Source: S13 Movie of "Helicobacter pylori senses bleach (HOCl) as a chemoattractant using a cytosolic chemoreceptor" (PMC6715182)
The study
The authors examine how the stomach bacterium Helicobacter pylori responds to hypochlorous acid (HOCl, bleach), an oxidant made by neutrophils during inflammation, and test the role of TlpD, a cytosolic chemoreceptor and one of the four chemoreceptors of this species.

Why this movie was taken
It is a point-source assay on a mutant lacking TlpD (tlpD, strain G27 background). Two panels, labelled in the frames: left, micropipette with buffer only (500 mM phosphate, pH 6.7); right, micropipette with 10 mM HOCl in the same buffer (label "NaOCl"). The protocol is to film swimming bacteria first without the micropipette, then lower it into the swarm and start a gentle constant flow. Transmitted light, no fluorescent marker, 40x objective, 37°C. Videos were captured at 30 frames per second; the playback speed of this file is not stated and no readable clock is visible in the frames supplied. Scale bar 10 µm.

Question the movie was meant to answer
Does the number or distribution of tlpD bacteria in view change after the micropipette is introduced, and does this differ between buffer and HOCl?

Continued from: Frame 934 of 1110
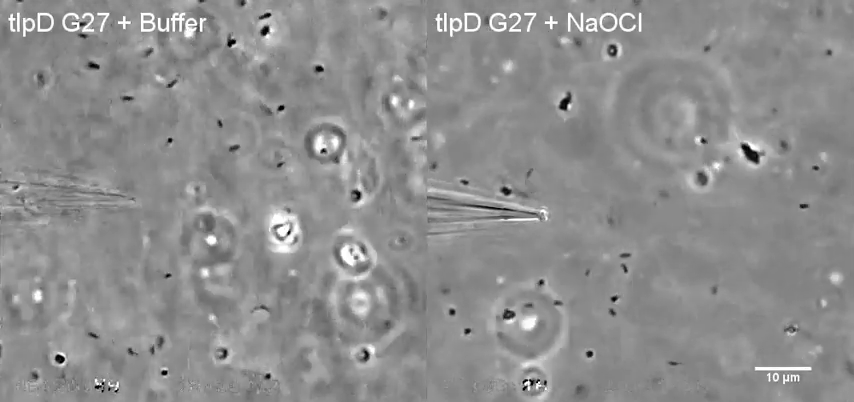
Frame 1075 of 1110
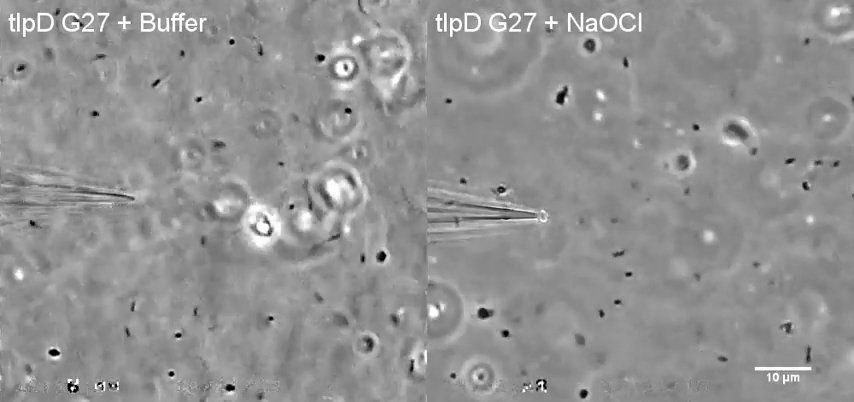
About 31 s after pipette appearance, the tlpD cells still show no common retreat from HOCl. Several small rods stay 15-20 µm from its tip, an earlier one passes at about 9 µm, and the rod flanking the shaft shifts only about 1 µm. Five or so cells come together 45-53 µm away, but with no emptying nearer the tip this is probably transit rather than flight.

In-focus numbers are in the mid or upper twenties with HOCl and above thirty in buffer, so the buffer panel, sparser at the start, now holds more visible cells. Motile buffer rods keep circling: one makes nearly three clockwise turns of about 5 µm, at roughly 12 µm/s. Surface circling and focus can raise counts without any chemical attraction.

A dark haloed body in buffer stays put for about 1.5 s, then travels roughly 12 µm outward and sideways in 3 s, while a bright out-of-focus body drifts about as far the opposite way. It is probably a cell starting to swim, though flow differing with depth remains possible.

The angular clump turns and leaves focus, wavering before a late shift, while its neighbour drifts smoothly. Without wild-type cells, this movie cannot attribute the absent response to TlpD loss.

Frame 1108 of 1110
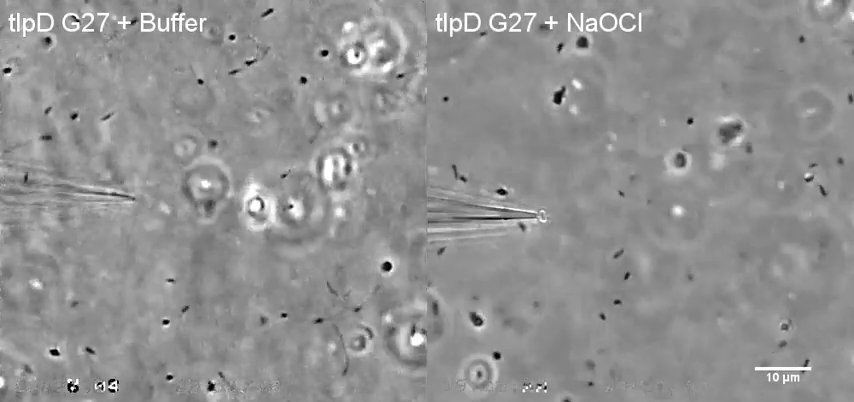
The tlpD cells end as they began, swimming independently without a shared response to HOCl. Around 32 s after pipette appearance, in-focus numbers are in the upper twenties with HOCl, roughly a quarter below that panel's own start, and above thirty in buffer, more than at its start. A rod appears late about 4 µm from the HOCl tip, and the cells 15-20 µm away shift less than 1 µm, so there is neither retreat nor build-up around the tip. The distant group in the HOCl panel breaks its line and thins within about a second, supporting transit.

In buffer, a compact cell travels about 10 µm steadily and obliquely toward the pipette's side at roughly 9 µm/s while a neighbour moves only 1 µm, as expected of flagellar swimming. The thin curved threads there are probably video trails, not filamentous cells.

Earlier notes dwelt on escape, but the missing accumulation matters equally, since HOCl might attract. Motility without TlpD persists; a lost HOCl response fits, but needs matched wild-type cells and confirmed delivery.

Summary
*H. pylori* swims with polar flagella. Chemoreceptors control CheA, and CheY-P promotes motor reversals, so a biased reversal rate moves cells along gradients. These cells keep TlpA, TlpB and TlpC but lack TlpD. The recorder's seconds counter ticks every 30 frames, so playback is real time.

Before the pipettes (frames 1-148, about 5 s), motile and idle cells were scattered without pattern, and one already swam in circles. Both pipettes appeared around frame 151, across a cut that probably lost only a second or two, with fewer cells in focus in both panels. Over the next 2 s the HOCl tip drew back about 10 µm, then jumped forward about 6 µm (frames 163-214), altering distances without moving the cells. Rods then swam toward, past and away from both tips at roughly 9-30 µm/s. Near HOCl, one rod looped about 5 µm from the opening and another stayed 2-3 µm from it for over a second (frames 500-610). A dark cell or small clump approached, reversed out to 32 µm, then came in to about 8 µm (frames 487-807). Cells neither gathered nor cleared around either source.

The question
No accumulation or clearing attributable to HOCl is visible. In-focus cells with HOCl went from about 35 before the pipette to about 25 near frame 793 and 28 at the end; buffer went from low or mid twenties to above thirty. So numbers do differ between panels, but the loss with HOCl came largely at the cut and early afterwards, and density within 20 µm of the tip did not fall. The buffer rise probably reflects focus and surface-circling swimmers.

Sister movies make this more telling. In wild-type G27, in-focus cells nearly double with HOCl over about 30 s and gather near the tip, but not in buffer. Cells lacking TlpA, TlpB and TlpC rise by about 40% with HOCl, and *cheA* cells stay level. The tlpD cells show no such rise, which fits loss of an attractant response that needs TlpD. Other work also reports that TlpD mediates a response to HOCl (PMC13001251). One movie per strain, a sparser tlpD culture, background drift and unseen HOCl delivery limit this; complementation is still needed.

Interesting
1. Cells near the HOCl tip are not obviously immobilised: rods loop and linger within a few micrometres (frames 500-610). *H. pylori* may tolerate brief exposure, or medium and cells may quench HOCl. Confidence is low because delivery is not visible; a pair that moved sideways in step near frame 640 may report weak flow. Track cells alongside an HOCl-sensitive dye and passive beads.

2. Swimmers in both panels circle, in buffer mostly clockwise late on, one at 30 µm/s in 0.75 s turns (frames 425-493). Near glass, clockwise circles seen from the bulk fluid indicate counterclockwise flagella pushing the cell, and attractant makes such swimming dominant (PMC7834020). Circling sense could therefore report receptor output in single cells, but trapping at the surface would also dilute a chemotactic signal. Confidence is moderate, since the viewing side is unknown. Compare circling sense with and without HOCl in wild type, *tlpD* and *cheY* cells.

3. The angular clump turns and moves against its neighbours' drift (frames 424-565 and 793-934). Attached swimmers may propel it, so aggregates could disperse as units. Confidence is low to moderate, since flow may vary with depth. Label flagella and compare clumps of motile and flagella-less cells with beads in the same chamber.

